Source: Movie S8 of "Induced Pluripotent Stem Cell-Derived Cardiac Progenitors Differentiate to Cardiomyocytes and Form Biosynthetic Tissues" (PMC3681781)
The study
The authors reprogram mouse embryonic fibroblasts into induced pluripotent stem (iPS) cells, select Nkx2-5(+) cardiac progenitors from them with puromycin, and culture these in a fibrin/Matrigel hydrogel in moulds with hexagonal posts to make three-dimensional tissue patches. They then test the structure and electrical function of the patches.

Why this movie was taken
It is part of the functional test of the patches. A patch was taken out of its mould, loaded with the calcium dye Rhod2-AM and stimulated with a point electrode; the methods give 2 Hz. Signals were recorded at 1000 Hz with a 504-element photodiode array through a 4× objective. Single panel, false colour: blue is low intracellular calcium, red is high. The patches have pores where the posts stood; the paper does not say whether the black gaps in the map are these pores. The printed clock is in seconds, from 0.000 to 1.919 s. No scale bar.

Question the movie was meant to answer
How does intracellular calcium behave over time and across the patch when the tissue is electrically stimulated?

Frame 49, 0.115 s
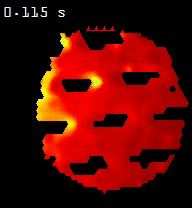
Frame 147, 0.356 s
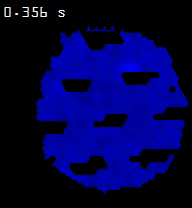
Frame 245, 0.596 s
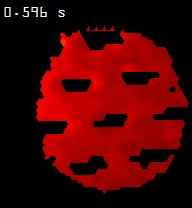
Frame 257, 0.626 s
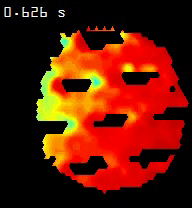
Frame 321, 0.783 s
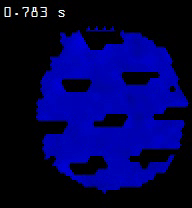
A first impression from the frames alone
Early and late recovery depend on which way a tissue edge faces, and the patch's outer margins obey the same rule. Seen: in every beat, tissue just past the far end of a gap (beyond the first and central gaps, and at the notch tip) falls early. Tissue at the near end of the first, central and top gaps stays high. The first-activated outer margin faces the same way as the early spots, and the far outer margin faces the same way as the late ones. The rim of the first margin drops well ahead of tissue just inside it (frames 45 to 49, 457, 659). The tongue beside the top gap is low on its outer edge and high on its gap side (frames 68, 470, 671). Inference: a directional displacement of tissue during contraction could give every edge this polarity. Part of the apparent 'recovery follows activation' at the two margins could then be motion rather than calcium. A gradient also exists in open tissue, so some of the order is probably real. The early strip along the second gap's upper side does not fit a single direction.

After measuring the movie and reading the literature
Tissue edges probably fake early and late recovery
In one recording of a lab-grown heart patch, calcium seems to recover early at edges facing one way and late at edges facing the other way; the likeliest cause, not directly tested, is tissue sliding under fixed light detectors as it contracts, and most of the left-to-right recovery order remains away from the edges.

What cannot be tested comes first: nobody recorded how this patch moved, and no version with contraction blocked exists. The edge pattern is seen; its cause is inferred, from one patch and four beats.

A patch that contracts slides under the detectors that record it. The first reader suspected that this, not calcium, sets odd recovery times at the edges. I turned the false colours into numbers and asked how early each place recovered for its activation time. Going round every edge, 41 of 43 stretches with a void on the left recovered early and 30 of 35 with a void on the right recovered late; chance would rarely do this (p = 0.0002). The late side is thinner: only 8 of those 35 exceed interior scatter, 7 of them in the left half. The clearest cases are opposite ends of the first gap, about 12-18 ms early and 10-18 ms late, and the two sides of the narrow tongue, in all four beats.

The margins are mixed. The upper left rim is 7-13 ms early, though more than half of its raw lead over tissue inside is simply earlier activation, and this verdict depends on how activation is corrected. The right margin shows no effect beyond scatter. It lies near the limit of the detector array, and a simulation cannot tell the alternatives apart there. So the claim that both margins obey the rule is not confirmed. The strip above the second gap breaks the rule.

The paper's other movies supply a control, in different conditions. In S4 and S6 the cells carry a red protein that is not a calcium dye. When the tissue twitches, all nine pores measurable on both sides brighten on one side and dim on the other, while the interior changes by under 1%. A simulated 16-micrometre rightward shift reproduces the signs, but its size depends on an assumed dye signal. Against a single simple shift, late deviations outlast early ones and timing follows local activation. Real stretch-related calcium differences therefore remain possible. Ordinary electrical loading predicts the opposite sign.

Motion at edges does not account for the main recovery order. Well inside the tissue the left-to-right delay is 17-21 ms, against 22-28 ms at the rims; edges add roughly 3-8 ms. Moving brightness texture inside the tissue was not tested.

Fig. 7H shows the same spots without remark, and the passages read mention no motion correction. Distortion of recovery timing by motion is already known. This is probably an instance of it: a caution for recovery maps of porous patches, not new biology.

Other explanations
1. Real calcium or mechanical differences at edges (stretch, cell density, thickness): about 15%. For: repeats in 4 of 4 beats, timing follows local activation, late and early residuals not mirrored. Against: must switch sign across one narrow tongue and between the two ends of the same gap. Untested directly.
2. Electrotonic modulation at obstacles: about 5%. For: interior recovery delay is smaller than activation delay. Against: PMC3792354 reports longer action potentials at early sites and shorter at late or collision sites; here upstream gap walls are late and downstream walls early. That paper is on voltage, not calcium.
3. Noise, compression or interpolation: about 3%. Against: p = 0.0002 over 173 segments and beat-to-beat r 0.83-0.90. Does account for the sites inside the null.
4. Other or mixed, including out-of-plane motion or detector blur: remainder. Per-detector scaling can magnify an edge effect but cannot set its sign by direction.
5. Whole recovery gradient is motion: disfavoured. Tissue >11 px from edges keeps slopes of 0.67/0.56/0.53/0.42 of recovery on activation. Brightness texture inside the tissue moving with contraction was not tested, so a smaller contribution stays open.

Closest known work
Nearest opened: PMC6224482, Christoph and Luther 2018: motion over brightness gradients distorts optical maps and broadens measured action potential durations; tracking reduces this. Same: proposed mechanism and effect on recovery timing. Differs: voltage dye, whole heart, camera. Left as new: only that recovery error sorts by the direction of pore edges in one porous patch, an instance of the known artefact.
PMC10952556 (opened): review of mapping contracting hearts; same mechanism, no porous patch.
PMC3792354 (opened): electrotonic rival, opposite sign at boundaries.
PMC5299411 (opened): mapped mouse stem-cell patches in fibrin hydrogel with calcium transient durations; no edge polarity in passages read.
PMC7264405, PMC9172765: search summaries only.

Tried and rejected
Hand-placed discs missed the right end of the first gap and understated it; replaced by outline-based regions and then an exhaustive contour test, because sites were partly chosen after viewing. A fit on tissue >16 px from edges rested on 263 px, so >11 px was used. Traces aligned by activation alone gave the left rim a small late residual and the right rim an early one; recovery follows activation with slope below 1, so regression residuals were used, and the left-rim verdict depends on that choice. Whole-frame registration understated S5 motion because the posts are fixed. Vertical shift alone does not correlate overall (0.06-0.11 upward, -0.15 to -0.20 downward). The combined right-and-up shift fits no better than rightward alone (0.49-0.55 versus 0.54-0.60). Using absence of undershoot as a strong objection was dropped: the model predicts little. The interior slope falls across four beats (0.67 to 0.42); noted, not pursued.

